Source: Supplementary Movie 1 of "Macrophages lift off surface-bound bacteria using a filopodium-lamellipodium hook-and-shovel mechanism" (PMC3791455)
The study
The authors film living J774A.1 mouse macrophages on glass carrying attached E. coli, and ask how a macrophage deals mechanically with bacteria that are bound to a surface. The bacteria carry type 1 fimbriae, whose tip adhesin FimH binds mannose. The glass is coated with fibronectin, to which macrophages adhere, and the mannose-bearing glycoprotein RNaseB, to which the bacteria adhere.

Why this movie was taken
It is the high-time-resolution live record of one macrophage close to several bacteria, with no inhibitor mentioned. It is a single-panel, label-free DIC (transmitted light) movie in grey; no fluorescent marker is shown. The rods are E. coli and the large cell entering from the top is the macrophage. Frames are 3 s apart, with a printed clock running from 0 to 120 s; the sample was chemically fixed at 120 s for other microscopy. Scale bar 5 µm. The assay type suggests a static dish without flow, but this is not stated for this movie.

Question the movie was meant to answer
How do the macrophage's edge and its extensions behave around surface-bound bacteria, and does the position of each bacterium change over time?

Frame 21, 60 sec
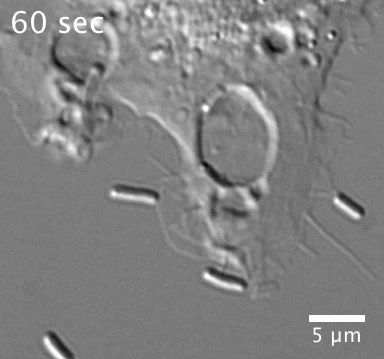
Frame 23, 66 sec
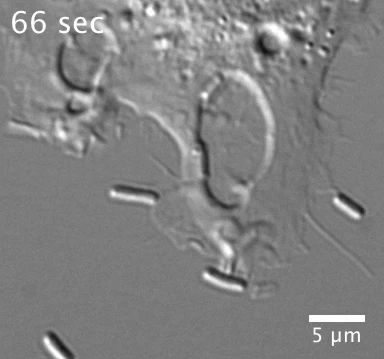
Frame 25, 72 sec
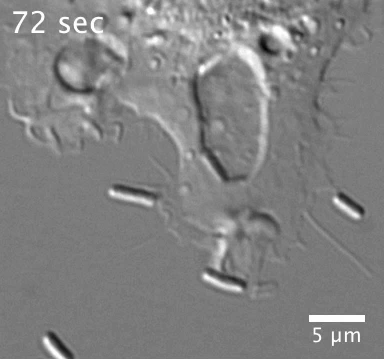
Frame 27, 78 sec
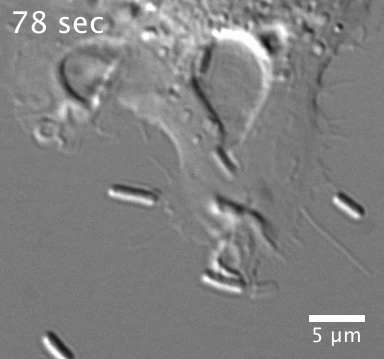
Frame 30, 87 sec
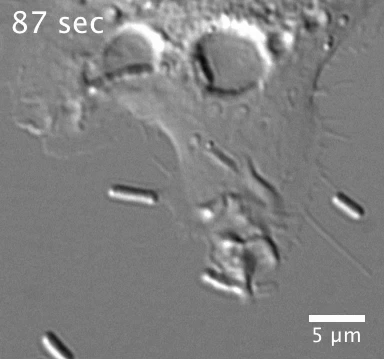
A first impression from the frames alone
A roomy vacuole may sort its solid cargo from its fluid, leaving one bacterium in a tight sleeve. Seen: a rod forms a straight part of a large vacuole's border at 72-75 s. By 78 s it sits beyond the tapered end, and by 81-84 s it is a separate body with cytoplasm between it and the rounding vacuole. Inference: if the rod was inside, the vacuole divided into a fluid part that moved inward and a tight part holding the bacterium. That is the reverse of the usual expectation that cargo travels with the maturing compartment. If the rod was only pressed on the outside, the vacuole simply let go of it. DIC cannot separate these.

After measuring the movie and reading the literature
Bacterium docks on a vacuole, then is released
In one event in one macrophage, a bacterium seems to come up against a large fluid-filled vacuole from outside, forms part of its border for about 20 seconds while the vacuole stretches, and stays behind when the vacuole moves inward; whether the two compartments briefly joined cannot be seen.

A macrophage that eats a bacterium also gulps fluid. The first reader asked whether one large fluid vacuole had sorted its solid cargo from its fluid, leaving a bacterium in a tight sleeve. The tests that would settle this, a membrane marker, a fluid dye or a section through this rod, do not exist for this movie. What follows is one event in one cell.

The parting is real. From 63 to 75 s a rod about 3 µm long makes a straight facet of the vacuole's lower-left wall. At 78 s the vacuole touches it only by a tapered tip, and from 81 s they are separate. Between 57 and 84 s the rod moves about 1.9 µm and the vacuole about 6.3 µm inward; drift is negligible. The rod lags and swings.

The preceding 20 s change the reading. At 45-54 s a rod-like bar lies outside a visible vacuole wall; the distance falls from 1.4 to 1.3, 0.9 and 0.5 µm, and the signals merge at 57 s. Its positions run on into the later rod in steps below 0.9 µm per frame. Against this, I marked its ends by hand amid ruffles, and it looks shorter at first (2.0 against about 3 µm). If it is the same rod, the bacterium came from outside and had not been sharing the vacuole's fluid.

The simplest account, about 65%, is docking followed by release: a bacterium in its own compartment or cup attaches to a macropinosome-like vacuole and later lets go. Why the vacuole tapers is untested. A brief fusion then fission, about 20%, would look much the same: the wall between them is unresolved at 57-75 s, a neighbouring vacuole disappears into the large one at 63-66 s, and a bright line lingers on the rod's inner side. That line is weak evidence, since a glass-bound rod beside a ruffle shows one too.

Bacterium 2 counts against a general release. It also forms a flat facet of a vacuole but stays with it, so 1 of 2 docked rods is released. The other five movies cannot test this.

The paper does not discuss this rod, but Figure 1 very probably contains it: an unlabelled anti-E. coli rod at the confocal panel's edge maps to its last position. Staining followed permeabilisation, so it identifies a bacterium, not its membrane. Tight bacterial vacuoles touching macropinosomes are known in Shigella invasion, and macropinosomes dock on phagosomes in Dictyostelium. What is new is only this single filmed sequence.

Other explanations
(a) Brief fusion then fission: the rod's phagosome merges with the vacuole at 57-66 s and leaves as a tight sleeve at 75-81 s. For: unresolved wall, a nearby vacuole fusion at 63-66 s, pointed tip, inner lobe falling from about +50 to +20. Against: no common lumen around the rod is seen; the lobe also occurs for a glass rod near a ruffle. About 20%. (b) Rod inside the vacuole from the start and then sorted from its fluid: conflicts with the bar lying outside at 45-54 s, unless that bar is a ruffle fold and not the same rod. About 5%. (c) Bacterium under the ventral membrane against glass: the rod's small displacement is for it; rotation by about 40 deg, a 1.9 µm shift, and no distinct rod-shaped contact in the IRM panel near the registered site are against (weak, the site is at the panel edge). About 7%. (d) A fold or tubule, not a bacterium: anti-E. coli stain at the registered place is against. About 3%.

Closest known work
Nearest: PMC4868309 (Shigella in epithelial cells; passages opened): a tight bacterial vacuole distinct from surrounding macropinosomes, with direct contact at vacuole rupture. Same: tight bacterial compartment touching a separate fluid vacuole. Differs: effector-driven invasion of non-phagocytes, contact tied to rupture. PMC13143211 (Dictyostelium; passages opened): macropinosomes dock on and fuse with phagosomes and with each other; differs in host, markers, and fusion rather than parting. PMC5937589 (Burkholderia in macrophages; passages opened): bacteria move freely in macropinosome-like compartments; differs because here the rod was apparently outside. PMC9203271 and PMC9630563 (abstracts only, not opened): macropinosome shrinkage and fragmentation. Left as new: only this one filmed docking-and-parting sequence of E. coli and a large vacuole in a macrophage, with no membrane evidence.

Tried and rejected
DIC line profiles as a test of inside versus outside: they exclude a resolvable fluid film on the outer side but not a tight membrane. The third bright lobe as proof of trapped fluid: a glass rod near a ruffle gave +25 to +30. Volume conservation: vacuole segmentation leaked in 10 of 14 frames. Origin as the glass rod at the cell tip at 0-18 s: plausible, but lost in ruffles at about 21-42 s. My first report said the rod moved less than 1 µm; the two-dimensional positions give 1.4 µm (69-84 s), and this is corrected.

